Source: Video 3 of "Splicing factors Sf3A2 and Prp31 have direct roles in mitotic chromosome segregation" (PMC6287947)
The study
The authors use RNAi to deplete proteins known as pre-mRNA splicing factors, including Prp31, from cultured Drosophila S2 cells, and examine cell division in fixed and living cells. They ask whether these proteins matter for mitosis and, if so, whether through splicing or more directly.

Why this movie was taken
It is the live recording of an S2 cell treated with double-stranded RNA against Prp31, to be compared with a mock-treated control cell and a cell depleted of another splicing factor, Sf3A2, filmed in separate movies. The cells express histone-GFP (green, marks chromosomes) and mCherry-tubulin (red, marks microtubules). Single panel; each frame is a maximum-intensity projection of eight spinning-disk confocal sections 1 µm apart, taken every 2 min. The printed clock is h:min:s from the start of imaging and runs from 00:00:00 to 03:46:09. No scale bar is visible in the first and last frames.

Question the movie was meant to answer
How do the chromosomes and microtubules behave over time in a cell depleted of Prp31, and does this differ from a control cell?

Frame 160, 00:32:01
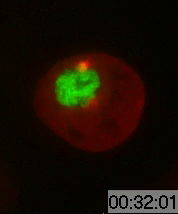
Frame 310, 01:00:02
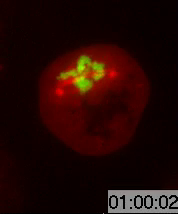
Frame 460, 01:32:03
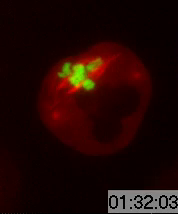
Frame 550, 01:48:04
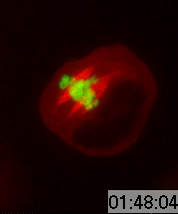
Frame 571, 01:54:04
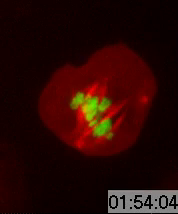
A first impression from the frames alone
Spindle is displaced sideways off the line joining its centrosomes while a compartment grows on the other side. Seen: at 1:00-1:04 bundles reach or nearly reach both centrosomes, and the chromosomes lie only slightly to one side of the line joining them. By 1:24 the chromosome-bundle unit lies about twice as far from that line, and by 1:36 farther still (by-eye estimates). The centrosomes stay nearer the enlarging tubulin-excluding compartment. Detachment is therefore a sideways offset as well as a lengthening gap along the spindle axis. Inference: the compartment may push the k-fibre array toward the cortex while astral microtubules hold the centrosomes, so weak k-fibre-centrosome links shear. This gives a mechanical alternative or addition to a pure pole-focusing protein defect, and the order of events can be tested. Reverse causality is possible: a released spindle could drift and the compartment fill the space.

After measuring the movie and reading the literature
Centrosomes slide away from an off-centre spindle
In the one filmed fly cell short of the protein Prp31, the spindle came to lie far off the line between its two centrosomes; over the whole interval this was mostly because the centrosomes moved, which argues against a growing dark compartment having simply pushed the spindle aside.

What cannot be tested comes first: there is one Prp31 S2 movie, as a 2D projection without a centrosome marker, so cause is untested and nothing here extends beyond this cell.

The geometry is real in 1 of 1 cell. Chromosomes and their microtubule bundles sit 9 px off the line joining the centrosomes at 1:02, 22.5 px at 1:24 and 30 px at 1:36, in a cell about 115 px wide. Bundles measured separately agree. Relative to centrosome separation this goes from 0.14 to 0.35; in the single control cell it stays at 0.11 or below. A tubulin-excluding compartment grows from 5% to about 25% of the projected cell.

The proposed push is mixed in the first half and contradicted in the second. From 1:00 to 1:24 the spindle moved 6-8 px toward the near cortex while the centrosome midpoint moved 5-7 px the other way, so roughly half the rise is spindle movement. From 1:24 to 1:34 the spindle returned 7-8 px toward the compartment, the centrosomes went 12-14 px further, and the offset kept rising although compartment area was flat or falling. Net spindle displacement is under 2 px in each of three reference frames. The compartment's fourfold growth at 0:50-1:02 came with almost no change in offset. Clearance was 11-19 px through 1:32, although force could pass through unlabelled material.

Uncoupling fits better. Bundle length stays about 50-60 px while centrosome separation goes from 48 to 90 px, so gaps open. The centrosomes end close to the cell edge; cortical pulling is an inference. Gaps and offset rise together, so order is undecided. After the compartment vanishes the right centrosome remains 19-35 px from bundles, but the left is again beside them and the spindle enters the freed space, which keeps confinement alive as a contributor.

The Sf3A2 movie has a centrosome-like dot 15-29 px from the bundles without a large compartment, but it is apart from the first frames, so it shows no detachment event. Fixed Prp31 spindles in the paper mostly reach their poles, which argues against a general Prp31 effect.

The paper prints the arrangement in Figure 2 stills without comment in the passages read. Detached, wandering centrosomes are known in fly cells lacking Asp or Mud, and bundle-centrosome gaps occur even in normal S2 metaphase. This is a new instance of a known kind.

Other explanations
1. Compartment pushes the array to the cortex and shears it off (first reader), about 18% as main cause. For: area and offset both rise (level r=0.82, which any two trends could give; offset and centrosome separation give 0.88); area rises before most of the offset; spindle moves 6-8 px toward the cortex in 1:00-1:24, chromosome-to-cortex distance falling 28 to 20 px; spindle enters the freed space near 1:54. Against: fourfold area growth at 0:50-1:02 with offset flat; clearance 11-19 px through 1:32, so no visible contact, although unlabelled material could transmit force; the second half of the offset growth occurs with area flat or falling and the spindle moving back toward the compartment; increments correlate at most 0.34 (2-min lead of area, about 20 points).
2. Projection of a tilting cell, about 12%. For: 2D only. Against: separation rises and gaps open.
3. Compartment fills space left by a drifting spindle, about 5%. Against: large before offset grows.
4. Segmentation or display artefact, under 5%; also visible by eye.
Rest: unresolved mixture. A mild steric limit on spindle position fits the best explanation.

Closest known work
Nearest: PMC10047693 (opened; Asp review): detached centrosomes in Asp-depleted S2 cells, free centrosomes wandering in the cell, Mud needed for centrosome-spindle coupling. Same: separation and wandering. Different: cause known; no compartment in passages read.
PMC6469034 (opened; Patronin, S2): detached centrosomes after Asp RNAi; Patronin-marked bundles lie apart from centrosomes even in normal metaphase.
PMC9323100 (opened): Asp-depleted S2 cells, broad poles and detachment.
PMC6003134 (opened): organelles kept out of the S2 spindle area; no displacement found in passages read.
PMC9671068 (abstract only): ER disruption changes embryo spindle size.
Left as new: only a timed, measured sideways offset beside a large tubulin-free compartment in one cell.

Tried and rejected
Lag analysis of increments: no lead can be claimed. The first gap metric was set by fragments at the centrosome edge and replaced by the largest bundle component; its stricter threshold broke up. Cell mask failed at about 1:42-1:44 and 1:50-1:52, so disappearance of the compartment was judged by eye. Video 2 dot: 15-29 px from bundles in ten sampled acquisitions, but already 17 px at the first measured, with three tubulin foci at the start, so its identity is uncertain and it is not evidence for a detachment event. Video 9 has small dark vesicles and no clean centrosome tracks; not measured. Dim red frames near 2:08 are an intensity change outside the window.

